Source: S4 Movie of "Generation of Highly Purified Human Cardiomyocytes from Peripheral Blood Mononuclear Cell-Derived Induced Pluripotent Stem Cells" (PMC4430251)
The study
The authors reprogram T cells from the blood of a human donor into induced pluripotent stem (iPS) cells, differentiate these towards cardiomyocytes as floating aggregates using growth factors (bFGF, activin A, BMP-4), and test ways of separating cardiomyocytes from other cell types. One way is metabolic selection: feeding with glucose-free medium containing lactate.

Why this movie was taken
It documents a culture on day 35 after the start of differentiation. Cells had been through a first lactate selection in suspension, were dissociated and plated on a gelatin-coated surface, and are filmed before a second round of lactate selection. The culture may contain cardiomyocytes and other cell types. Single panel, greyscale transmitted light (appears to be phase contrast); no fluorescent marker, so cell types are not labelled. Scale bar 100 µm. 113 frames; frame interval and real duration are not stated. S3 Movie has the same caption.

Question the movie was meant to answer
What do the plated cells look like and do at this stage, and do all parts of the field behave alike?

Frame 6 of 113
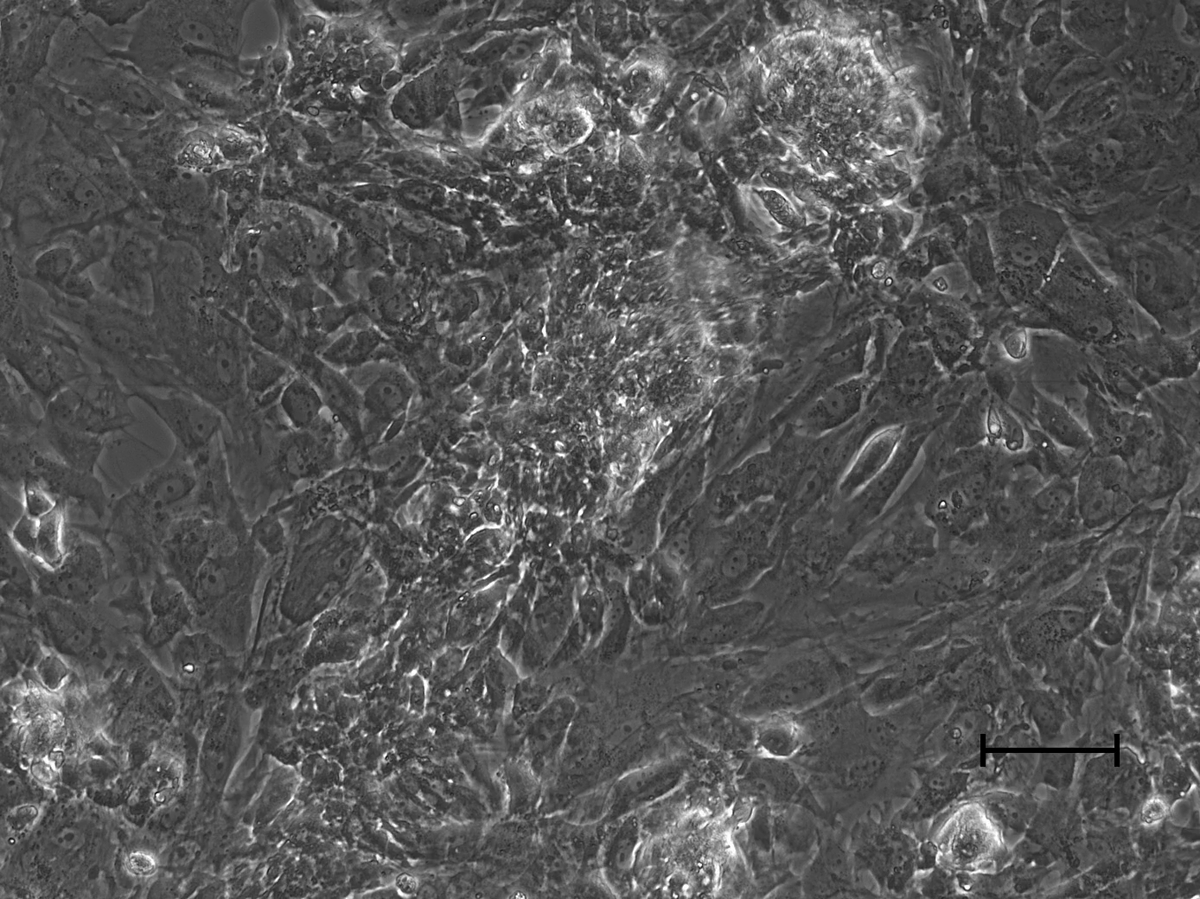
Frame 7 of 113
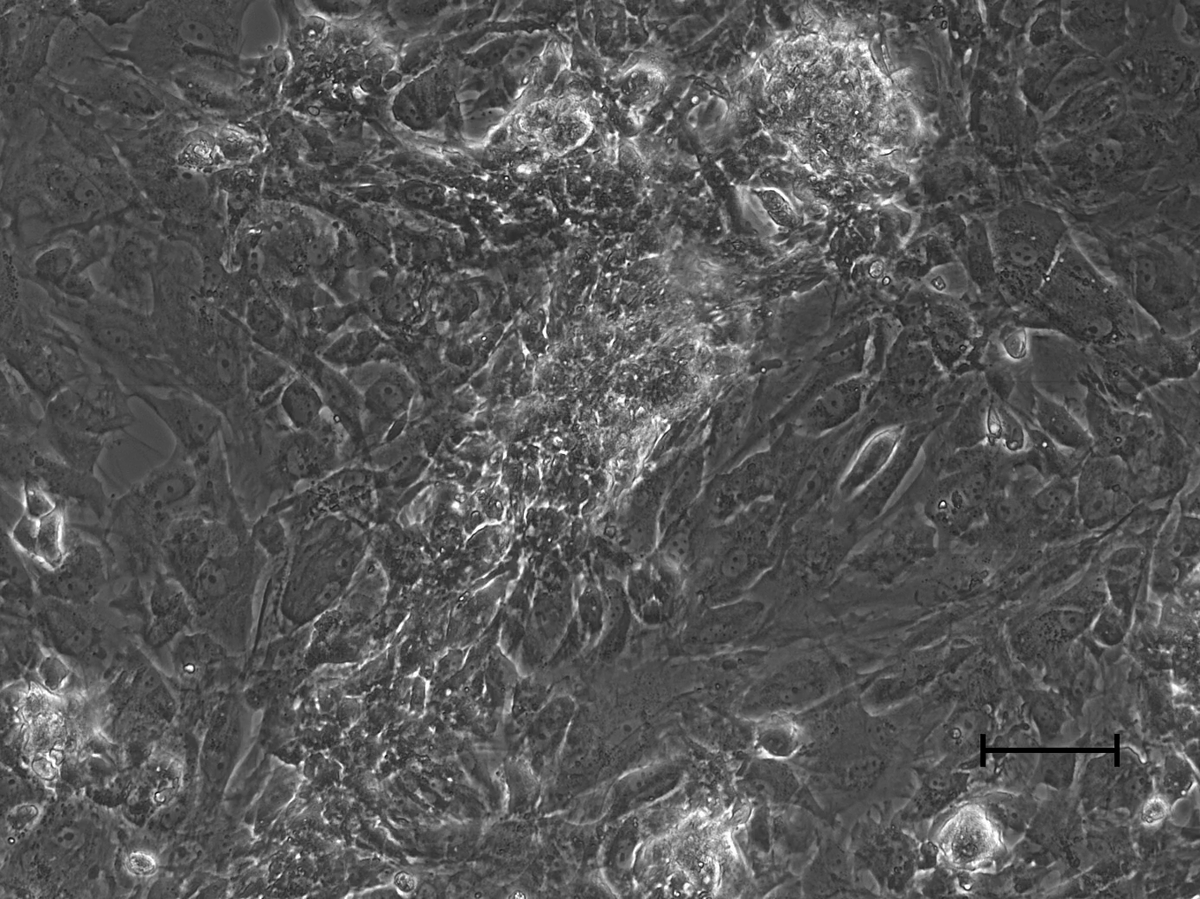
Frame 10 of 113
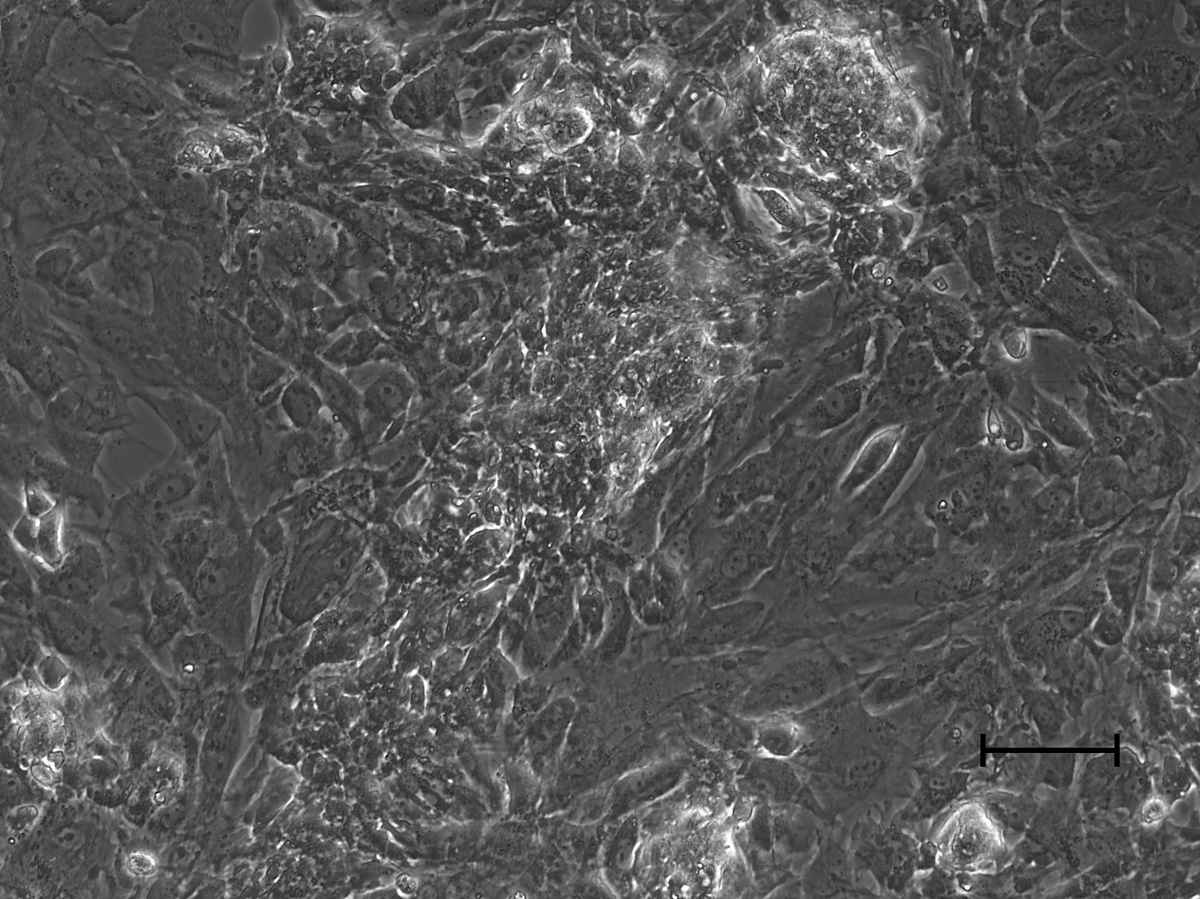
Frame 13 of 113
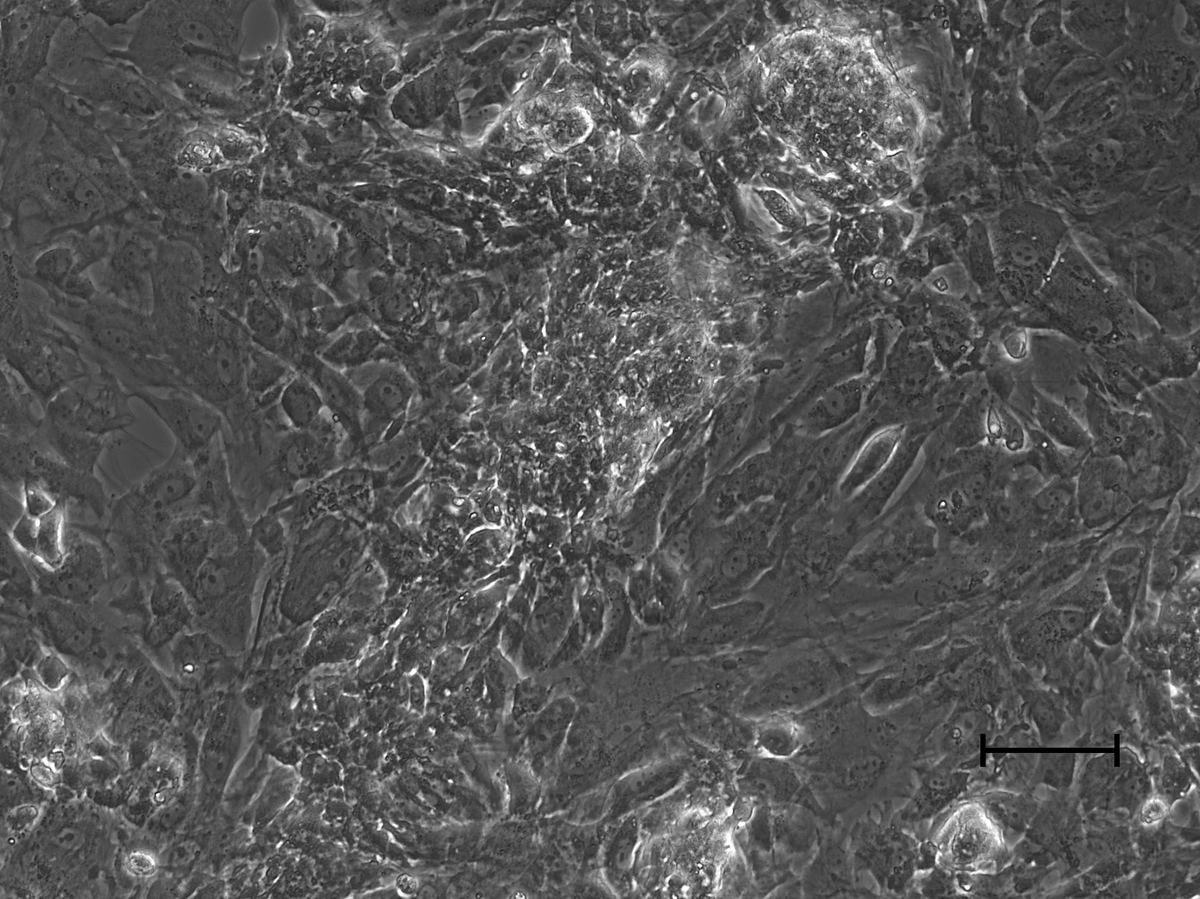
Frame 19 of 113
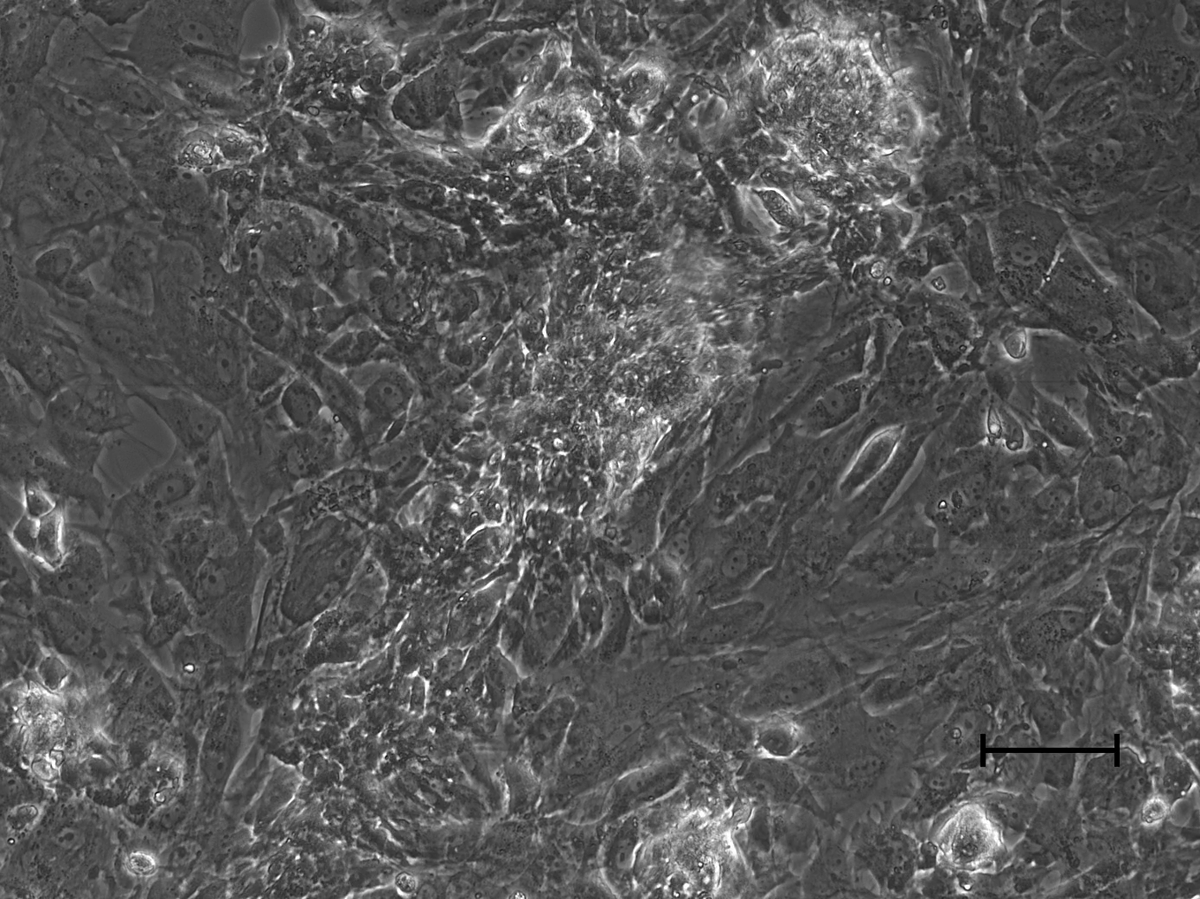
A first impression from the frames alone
Separated mounds beat in step with the tract across nearly still flat cells. Seen: the tract and the separate mounds start each of nine contractions in the same frame (notes: within about 0.15 frame), with no visible compact bridge and little motion in the flat cells between them. Known: fibroblasts coupled by gap junctions can relay excitation passively over short distances in rat cultures. Inference: the flat cells, or thin unnoticed cardiomyocytes, may connect the mounds electrically. If so, removing non-muscle cells by a second lactate selection could desynchronise the culture as well as purify it. A path outside the field, or tugging too small to see, remains possible.

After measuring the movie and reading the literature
Separate heart-cell mounds share one beat
In a mixed dish of human stem-cell-derived heart cells, four mounds lying about 0.1 mm or more from the main beating tract contracted with it on nine of nine beats, but the film cannot show whether the flat cells between them, thin hidden muscle bridges or paths outside the view carry the signal.

What the film cannot settle comes first. It has no cell-type, voltage or calcium signal, and the same field was not filmed after selection. A planted-bridge test shows that thin (8 um) or weakly shortening muscle bridges would be missed in all three gaps tried. The identity of the connection is therefore untested.

What is seen is firm. Four of four mounds contract with the central tract on nine of nine beats. Each shortens about its own centre while the flat cells around are stretched, so the mounds are active muscle. Gaps without detected shortening are about 95-105 um (left mound to tract), 120-165 um (bottom to tract), 90-105 um (lower right to bottom) and 135-165 um (right edge to lower right); smaller shortening patches lie closer to some mounds. Two of four mounds, bottom and lower right, start 0.2-0.3 frame before the tract by three methods; the left leads by about 0.1 and the sign for the right edge depends on the method. The reader's 0.15-frame limit is thus too strict for two of four.

The pattern repeats in the one other movie of this stage: seven islands in S3 share seven of seven beats, with a spread up to 0.34 frame. Floating aggregates in S1 and S2 have no single rhythm. In S5, after further selection, the main mass and two neighbouring areas stay in step but one strand beats four times against five. This fits loss of coupling in purified cultures, but it is one strand in one unpaired movie. The strand also runs into flat cells of the main mass, which shows that such contact does not guarantee relay.

Electrical coupling by some cellular path is the likeliest cause (about 80%, inference). Thin or off-field muscle is at least as good a conductor as non-muscle cells: three of four mounds touch the frame edge at a strict threshold and all four at a weak one. Fig 3B shows troponin-negative lanes but also thin troponin-positive extensions. Fig 2 shows connexin 43 in cardiomyocytes, not in the bridging cells. Mechanical triggering is less likely but was not tested directly.

The paper, in the text and figures read, does not discuss synchrony between islands. Synchronised human iPSC-cardiomyocyte aggregates with non-muscle partners are known (PMC8370973), as is relay by probable fibroblasts (PMC3123623). What remains is a modest new example and a testable question about purification.

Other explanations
Thin or off-field cardiomyocyte bridge as the full electrical path: about 50-55%. For: 4 of 4 mounds reach the edge at weak threshold; 8 um bridges are undetectable; cTnT-positive extensions in Fig 3B. Against: no shortening path seen within the field, but that test is weak.

Mechanical triggering by tugging: about 15%, not directly tested. For: flat cells move 0.2-1 px across the left and bottom gaps; a leading mound could itself be the trigger. Against: 0.05 px in other gaps; the S5 strand next to a moving mass is not entrained.

Common external drive (vibration, stimulation): about 3%. Against: flow converges on each mound and far flat areas are still; no pacing in the passages read; S1, S2 and S5 show separate rhythms, though under other conditions.

Chance equal rates: below 1%. Against: small lags throughout 9 beats in 4 mounds, and the repeat in S3.

Looping, splicing or compression: below 1%.

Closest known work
Nearest: PMC8370973 (opened, passages read). Human iPSC cardiomyocytes with pre-epicardial cells form aggregates; neighbouring ones 'appeared to form a connected network, capable of synchronized excitation-contraction coupling', spontaneous and point-stimulated. Same: human iPS-derived aggregates with non-muscle cells, in step. Differs: deliberate co-culture, aggregates described as connected. Left as new: only measured gaps without detected shortening and the unpaired contrast with S5 after lactate.

PMC3123623 (opened, passages read): two cardiomyocytes or networks joined by probable fibroblasts synchronise, with 0.7-6 ms delay through one cell and 11 ms through two, and sometimes lose synchrony. Same: proposed relay. Differs: isolated cells in microchambers, electrodes, defined bridges.

Search openings only, not opened: PMC4886689 (electrotonic conduction across mouse scar, partly Cx43); PMC8178324 (beating synchrony of cardiomyocyte clusters).

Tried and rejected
A conduction-direction map was not used: latency in low-motion tiles is noisy and interpolation depends on sampling phase. The bottom and lower-right lead survives three methods but could come from mound size or twitch shape, so no pacemaker is claimed. The right-edge lag has no settled sign. 'No muscle bridge in the field' was tested by planted bridges and withdrawn for thin or weak ones. The larger gaps in the first draft (257, 220 um) and the claim that the lower-right mound is clear of the edge were corrected. Conduction speed not calculated (unknown frame interval). In S5 the 'empty', right-strand and bottom-middle threshold crossings were drift or noise. Searches for the original rat fibroblast-relay papers did not return them.

